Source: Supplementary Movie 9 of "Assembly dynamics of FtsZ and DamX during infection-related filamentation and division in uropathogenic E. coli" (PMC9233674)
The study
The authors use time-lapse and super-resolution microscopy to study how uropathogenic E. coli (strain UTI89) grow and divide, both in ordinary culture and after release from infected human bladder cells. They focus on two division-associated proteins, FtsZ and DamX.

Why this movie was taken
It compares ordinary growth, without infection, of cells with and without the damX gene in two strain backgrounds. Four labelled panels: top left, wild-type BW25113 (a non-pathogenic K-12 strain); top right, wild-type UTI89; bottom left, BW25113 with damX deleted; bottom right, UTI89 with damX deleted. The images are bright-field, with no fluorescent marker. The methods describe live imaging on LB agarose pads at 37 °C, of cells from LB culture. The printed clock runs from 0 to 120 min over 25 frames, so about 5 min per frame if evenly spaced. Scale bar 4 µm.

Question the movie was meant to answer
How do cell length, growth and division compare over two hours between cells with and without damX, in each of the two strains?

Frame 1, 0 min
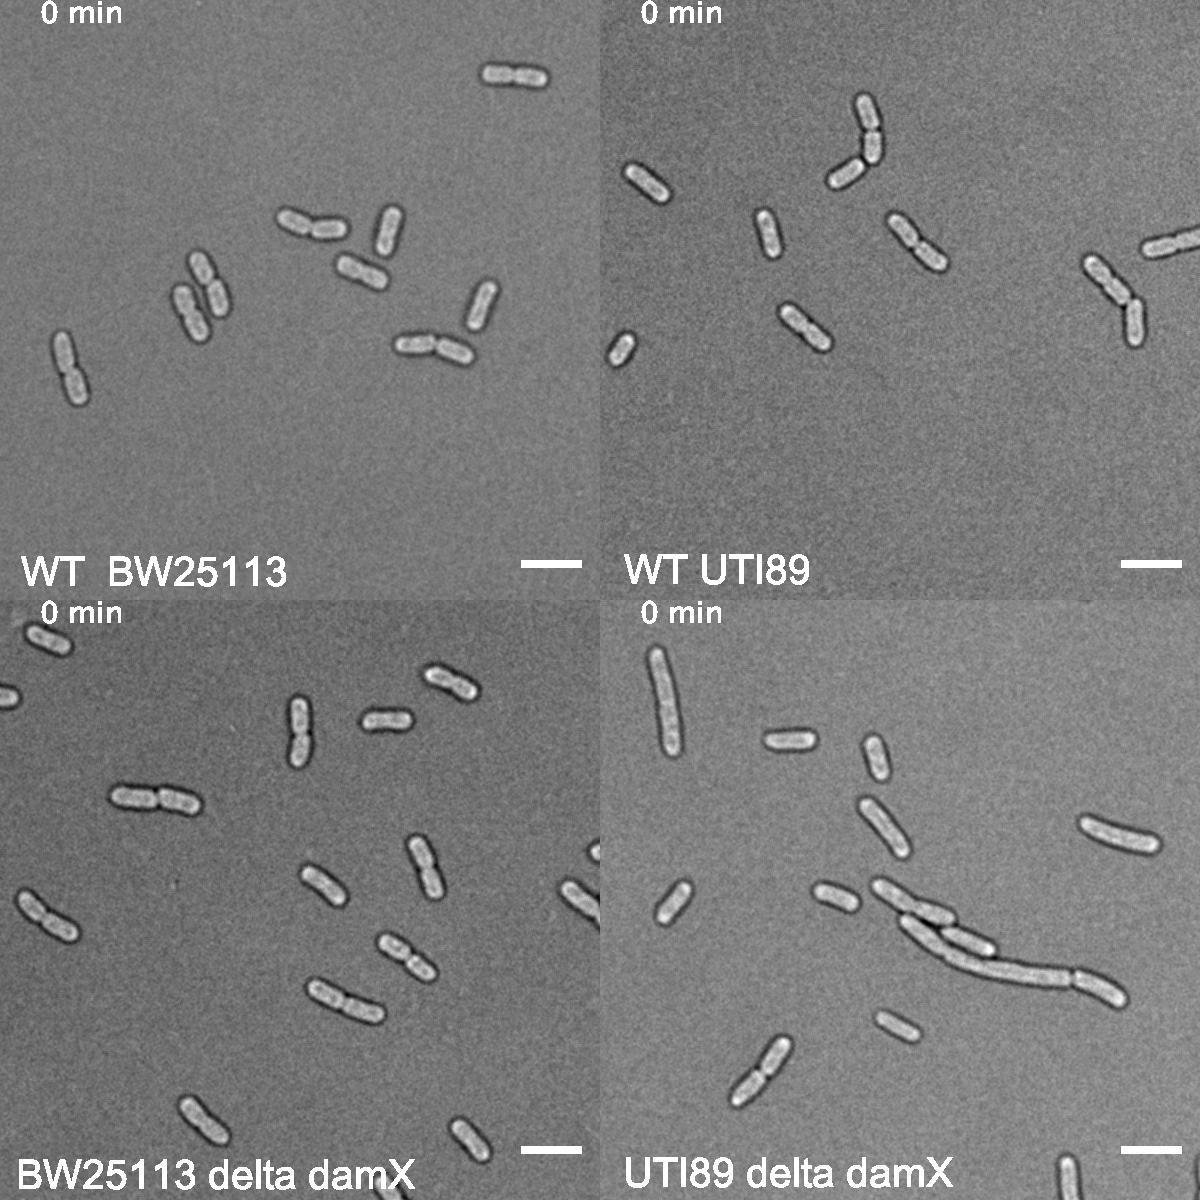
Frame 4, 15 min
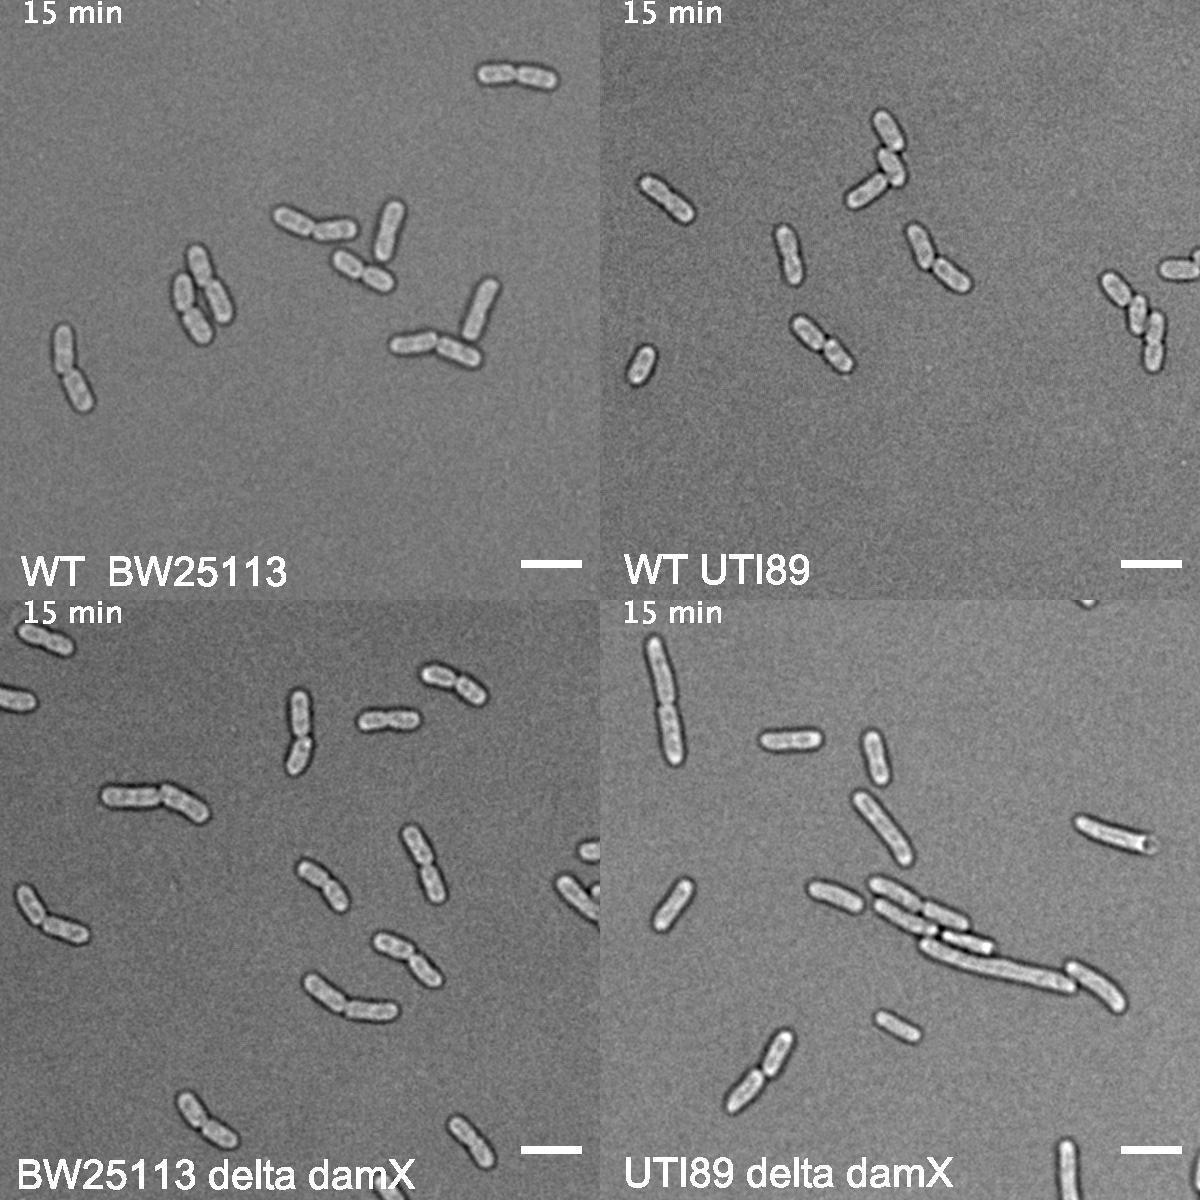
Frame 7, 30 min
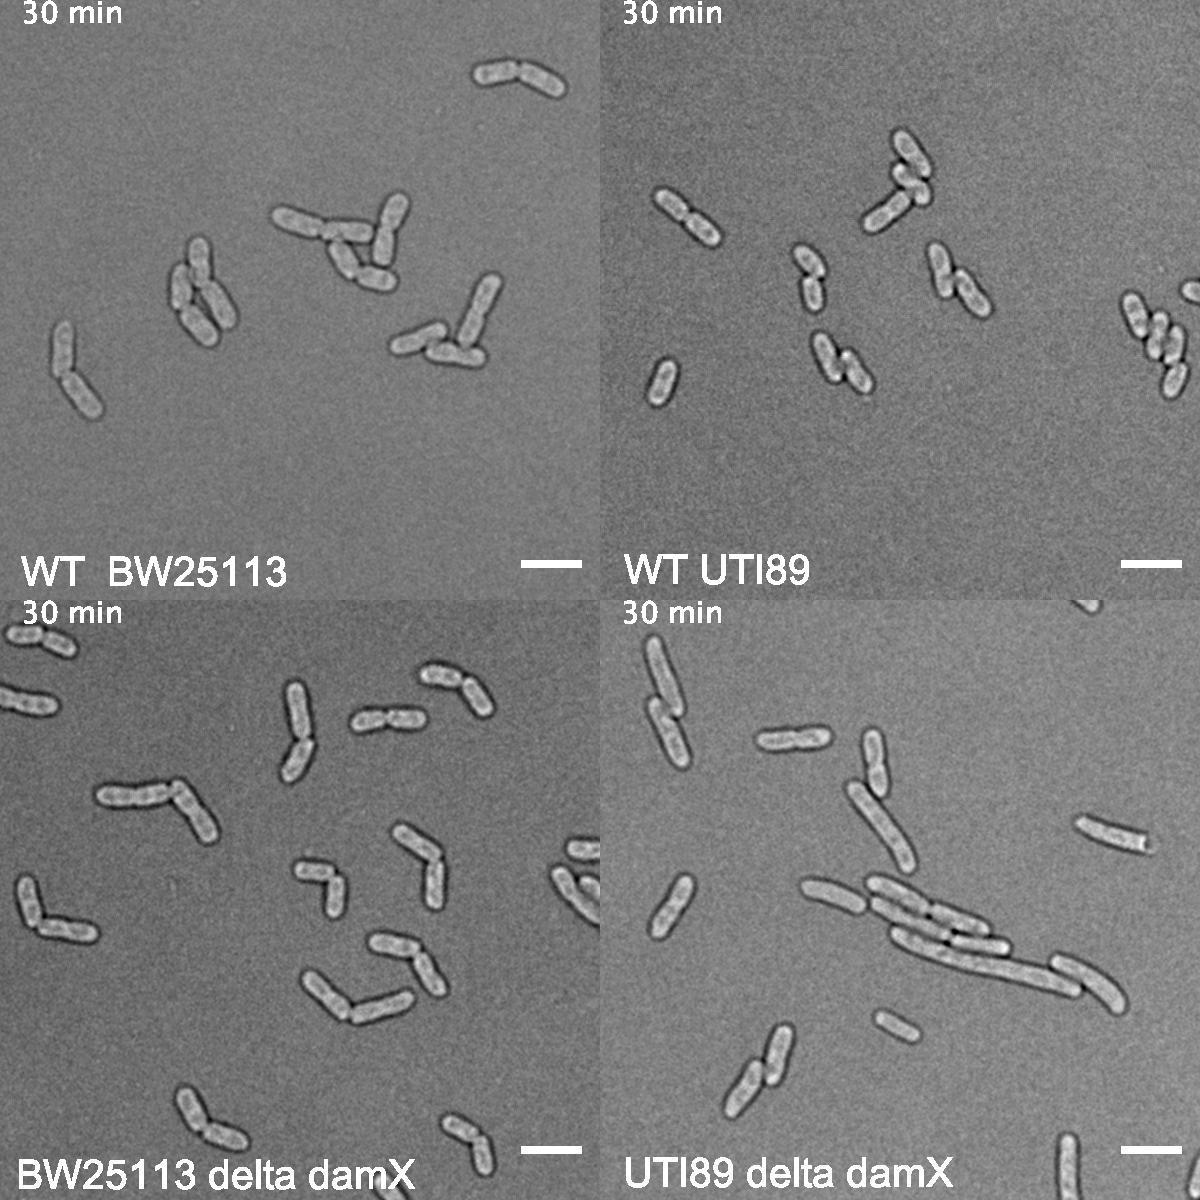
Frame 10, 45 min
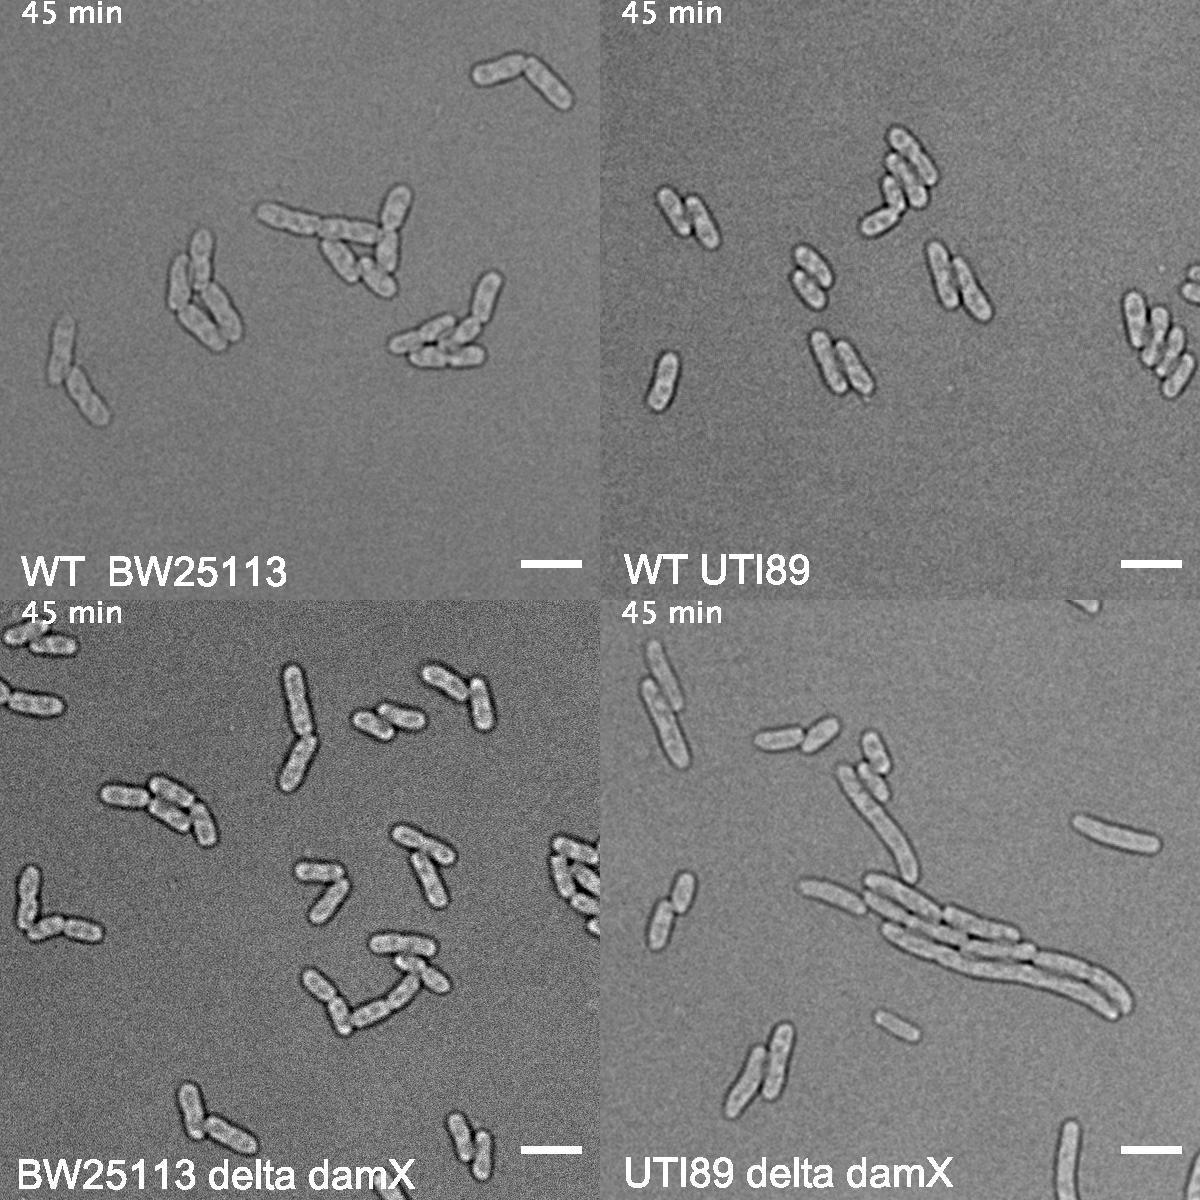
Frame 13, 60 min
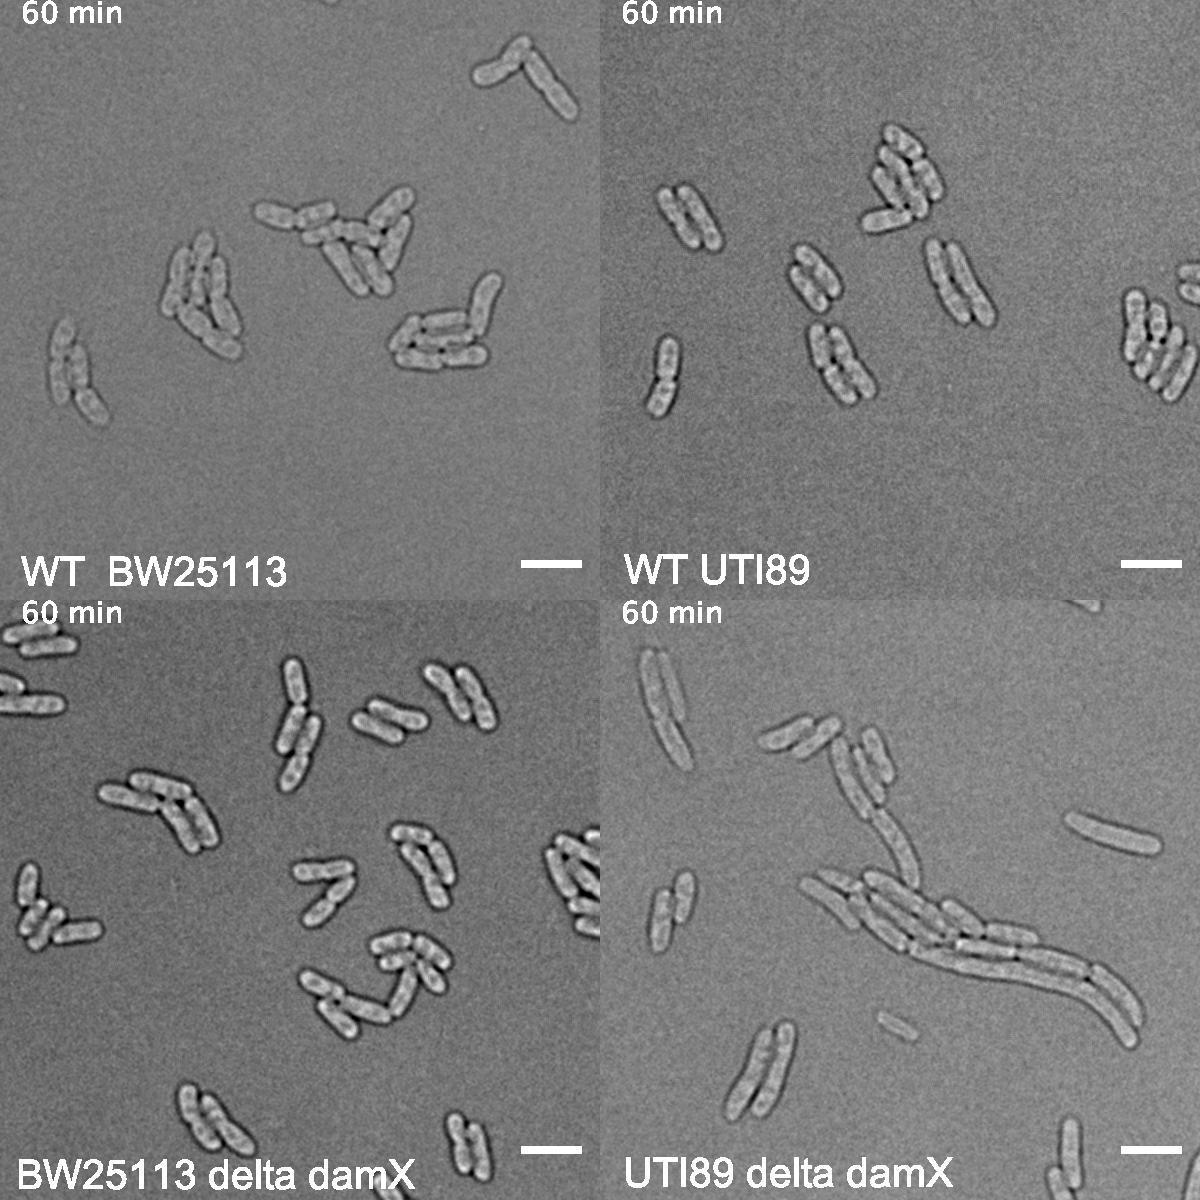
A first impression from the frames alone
A ΔdamX filament repeatedly divides near its ends while its interior stays undivided. Seen: the filament is about 12 µm at the start. It releases end pieces of about 4–6 µm by 10, 55 and 75 min, and probably another from its opposite end from 90 min. The main body still grows to about 28 µm with no clear interior septum. Established: FtsZ rings in filaments are positioned by the Min system and nucleoid occlusion, and dividing filaments can use sites away from midcell. Inference: without DamX, UTI89 may mature only one or a few division sites at a time, favouring those near poles, so elongation outruns cutting. It is one filament and was already long at 0 min, so the cause is open.

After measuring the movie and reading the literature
Long mutant bacterium repeatedly sheds pieces from its ends
One very long UTI89 cell lacking damX shed four rod-sized pieces from its ends while its middle grew to about 25 µm uncut, but shorter long cells of the same mutant split near their middles and wild-type filaments also shed end pieces, so the pattern cannot be pinned on the missing gene.

The test that would decide the cause, wild-type filaments of matched length in LB, is not available in these movies. What follows is description plus inference.

Seen: the long UTI89 ΔdamX cell does what the first reader described. It starts at 12.9 µm and loses pieces of 4.2, 5.2 and 6.2 µm from its left end by 5, 55 and 75 min and 4.4 µm from its right end at 90 min, with a probable fifth cut at 120 min. The body ends at about 25.5 µm. Its elongation, 0.0176 per min, is close to the paper's 0.0187 for wild-type filaments, so it is long through rare division, not fast growth. No completed interior septum is visible, but the septum profile missed one known forming cut, so an early constriction could be missed.

The cuts (4 of 4) lie at 0.21-0.30 of mother length, near quarter points. In SM10, the other ΔdamX filament, 3 of 3 lie at 0.22-0.31. Under equal use of all sites, four terminal cuts here have a rough chance of 0.17, so an end preference is not established.

Two results go against a DamX-specific preference for poles. Three of three other long ΔdamX cells in the panel, about 9-11 µm, divided near their middles (0.42-0.48). And end release occurs with DamX: the paper reports 4.7-5.1 µm pieces from wild-type filaments and about 75% of first divisions off midcell, and SM1 shows one. Together these fit pieces of about 4-6 µm cut from whatever length is present.

What may differ is the interior. In wild-type SM1 it was cut about 10 min after the first end piece, and in SM6 by 6-9 min, alongside end cuts; here it lasted nearly two hours. Against a general slowdown, the last two intervals (20 and 15 min) match wild-type ones, the mutant population doubles normally, and part of another wild-type filament in SM1 elongated for about 55 min without a visible cut. Unstable FtsZ rings in elongated ΔdamX cells offer a plausible reason for few maturing sites, untested in this cell.

The paper reports the elongation, ring instability and wild-type end release, but in the figures, supplementary figure and text I read it does not give cut positions in ΔdamX filaments. The finding is real, of a known kind, and limited to one filament here and one in SM10.

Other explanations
1. Few events and equal use of all sites: rough p about 0.17 for four terminal cuts (unit size guessed, first cut terminal by necessity). End bias not established; about 0.4 that chance suffices for the bias. 2. DamX loss makes division favour poles: for, 7 of 7 cuts in two ΔdamX filaments sub-terminal; against, 3 of 3 shorter long ΔdamX cells cut near the middle and wild-type filaments show end release. About 0.07. 3. DamX loss lowers the number of maturing sites without moving them: for, unstable rings, long uncut body; against, the last two intervals (20, 15 min) match wild-type intervals of 15-21 min, and population doubling is normal, 28.1 against 30.2 min. About 0.4, compatible with the best explanation. 4. Missed completed interior septum: about 0.1. 5. Crowding by neighbours: not tested; about 0.05. 6. Display or splice artefact: growth continuous, no splice seen in this panel; below 0.03. Percentages overlap because 1 and 3 can both hold.

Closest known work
Nearest: PMC9233674 (source, opened). Same: end release, piece size, off-midcell first divisions, in wild-type post-infection filaments; elongation and unstable rings in ΔdamX. Left as new: the cut positions of one (with SM10, two) ΔdamX filaments and the long-lived uncut body. PMC4981707 (opened by keyword): UTI89 ΔdamX fails to filament in infection and deletion was said not to affect division; no cut positions in passages read. PMC7642682 (opened by keyword): single damX deletion no phenotype or mild chaining, damX dedD double filamentous, DamX stimulates PBP1B; no cut mapping in passages read. Antibiotic-filament work (source's reference 31) read only through the source. PMC11613459 and PMC6133276 seen in search only.

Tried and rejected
A general pole preference: rejected after 3 of 3 other long ΔdamX cells cut near the middle. My earlier wording that both wild-type filaments cut the ends first: withdrawn, SM6 cuts its interior by 6-9 min. Automatic septum detection: not sensitive enough for early septa. Equal-site null: p about 0.17, no significant bias. SM1 scale estimated from the displayed bar after automatic detection failed. SM1 lower wild-type filament: part of it elongates for about 55 min with no cut seen in a view that crops its far end, so wild-type bodies can also stay uncut for a while. Searches found nothing closer.

